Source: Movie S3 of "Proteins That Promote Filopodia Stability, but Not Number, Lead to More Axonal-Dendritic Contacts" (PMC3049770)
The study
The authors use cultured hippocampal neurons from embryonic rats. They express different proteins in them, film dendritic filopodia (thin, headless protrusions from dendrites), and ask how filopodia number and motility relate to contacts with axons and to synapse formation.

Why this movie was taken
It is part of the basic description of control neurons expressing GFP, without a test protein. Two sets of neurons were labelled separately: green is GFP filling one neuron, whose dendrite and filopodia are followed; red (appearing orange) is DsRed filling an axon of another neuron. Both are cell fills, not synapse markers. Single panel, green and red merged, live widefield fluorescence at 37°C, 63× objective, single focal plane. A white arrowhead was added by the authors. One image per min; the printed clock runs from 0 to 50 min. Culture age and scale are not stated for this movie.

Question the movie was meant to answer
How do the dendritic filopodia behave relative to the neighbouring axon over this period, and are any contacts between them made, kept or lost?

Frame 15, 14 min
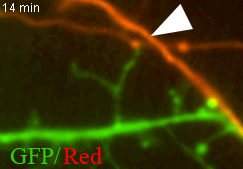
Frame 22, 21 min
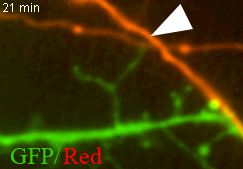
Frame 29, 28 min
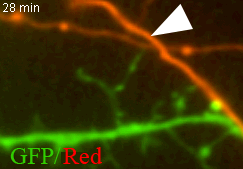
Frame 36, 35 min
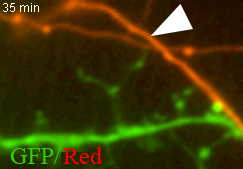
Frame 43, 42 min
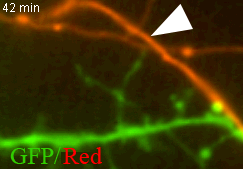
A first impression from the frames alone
A GFP-filled thickening shuttles along the branch, then runs back toward the node while the tip stays. Frames: the thickening is near the node at 18 min, farther out at 22-25 min, close to the tip at 35-41 min, and then moves back from 44 to 50 min, leaving a faint distal thread. Filopodia are usually described by tip extension and retraction; here the contents move over much of the branch without matching tip movement. Inference: an actin-rich or membranous packet could ride retrograde flow, or a wave of membrane tension could move the bulge. The final run could precede retraction, which the movie does not reach.

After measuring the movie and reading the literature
A bulge slides along a contact-holding filopodium
In one of seven filopodial shafts checked, a swelling sat near a touching axon and then slid about two micrometres back along the dendritic filopodium, while a thinning thread still spanned the gap to the axon when filming stopped.

Two limits come first. The sustained run was found in 1 of 7 filopodial shafts, once, and no test of cause is possible: the movie has only cytosolic GFP, one plane and no end-point beyond 50 min.

Filopodia are usually described by what their tips do. In this one the contents are visibly rearranged. From 20 min a swelling can be followed in every frame on the branch facing the axon. It drifts outward irregularly by about 1 um, lies near the axon until 42 min, then slides about 2 um towards the branch node in eight minutes, 7 of 8 steps inward. GFP signal falls distally as it rises proximally. The scale is inferred.

Parts of the first report shrink. The bulge seen near the node at 18 min cannot be linked to the later one. 'The tip stays' is also too strong: the thread still spans the gap, but its contrast nearest the axon drops to about three times the local noise by 50 min, and red bleed-through hides the end. Fading could be emptying or the start of withdrawal.

Focus is the main artefact. The dendrite softens during the inward run, and that slow trend parallels bulge position (r=0.89). But minute-to-minute changes do not correlate (rho -0.13), the branch stays about 6 px wide, and the truly defocused early frames broaden the branch to 11-12 px without sliding its bright patch. A travelling bend is not supported overall, since the shaft bends no more at the bulge than elsewhere; yet it does bend there, by 15-18 degrees, in the last four frames.

Elsewhere, the same detector that finds the run here (10 px) finds at most 4.5 px in four trackable shafts; two more gave no usable track. S6 has beads that brighten and fade, and one filopodium there lost everything beyond a stationary bulge, which does not support inward runs as a required prelude to retraction.

The authors use the movie for stable contacts and print the same filopodium in Fig 3A without comment on the bulge; Fig S2 could not be opened. The nearest work I opened describes actin blobs that move both ways in fly dendrites, stall before branching and do not dictate tip behaviour. A packet returning to the node before a twig sprouted here resembles that, once. These blobs, and hippocampal actin waves, are several-fold faster. I judge a real moving thickening about 85% likely and an actin cause about 40%: a modest single-filopodium case of a known kind.

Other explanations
1. Focal slice through a uniform shaft (about 8%). FOR: single plane; dendrite sharpness falls 13.2 to 10.9 with the run, r=0.89. AGAINST: that correlation vanishes step-to-step; branch width unchanged; at 0-10 min a larger focus loss left the bright patch at 39-42 px. The z-stack that would close it does not exist. 

2. Kink, loop or buckle of the shaft (about 7%). FOR: visible bends at some frames, and 15-18 degrees at four of the last four frames (47-50 min); filopodia can twist and buckle. AGAINST: over 20-50 min bend at the bulge is no larger than elsewhere (median 7.6 v 8.4 degrees; larger in 14 of 31 frames) and brightness does not rise with bend (rho -0.28, p=0.12). A sub-resolution coil is not excluded. 

3. Organelle or endosome swelling the shaft (about 20%). A cytosolic fill cannot tell; needs organelle labels. 

4. Membrane tension / pearling (about 15%). Several beads at once fit; untested. 

(3, 4 and the actin cause are alternatives within 'real thickening'; about 10% is left for other causes.) 

5. Inward run precedes retraction. Untested: film ends with a fading thread. In S6 D the part beyond a nearly stationary bulge was lost at about 17-18 min, so an inward run was not needed there.

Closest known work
PMC6168249 (opened), the nearest: F-actin blobs move both ways in Drosophila da-neuron dendrites at 1.4 um/min, turn at branch points, stall at future branch sites, and their direction does not dictate terminal dendrite extension or retraction. Same: two-way packets not tied to tip movement. Different: actin label, fly dendrites, about 7-fold faster. What is left as new: one example, by cell fill, in a rat dendritic filopodium spanning to an axon. 
PMC5741660 (opened): actin waves in rat hippocampal neurites, 2.2 um/min, enlarge and pull growth cones; base to tip, neurites rather than filopodia. 
PMC8960877 (opened): filopodia twist, coil and buckle with retrograde flow; bears on rival 2. 
PMC4805541 (not opened; abstract): actin waves transiently widen the shaft. 
PMC2771285 (not opened; abstract): actin flow in spines.

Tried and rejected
First automatic path followed dendrite and axon; discarded, masked path used. Near-node start at 18 min rejected. Focus slice tested by width, the defocused period and step correlation: mostly rejected. Visible kink tested by bend angle: not supported overall, though the last four frames do bend. Sustained run elsewhere: searched, not found. Not testable here: actin, membrane and organelle identity; z-position; later retraction. Movies S4, S5, S7 not examined. Ten open title/abstract searches found no direct report, which is not proof of absence.

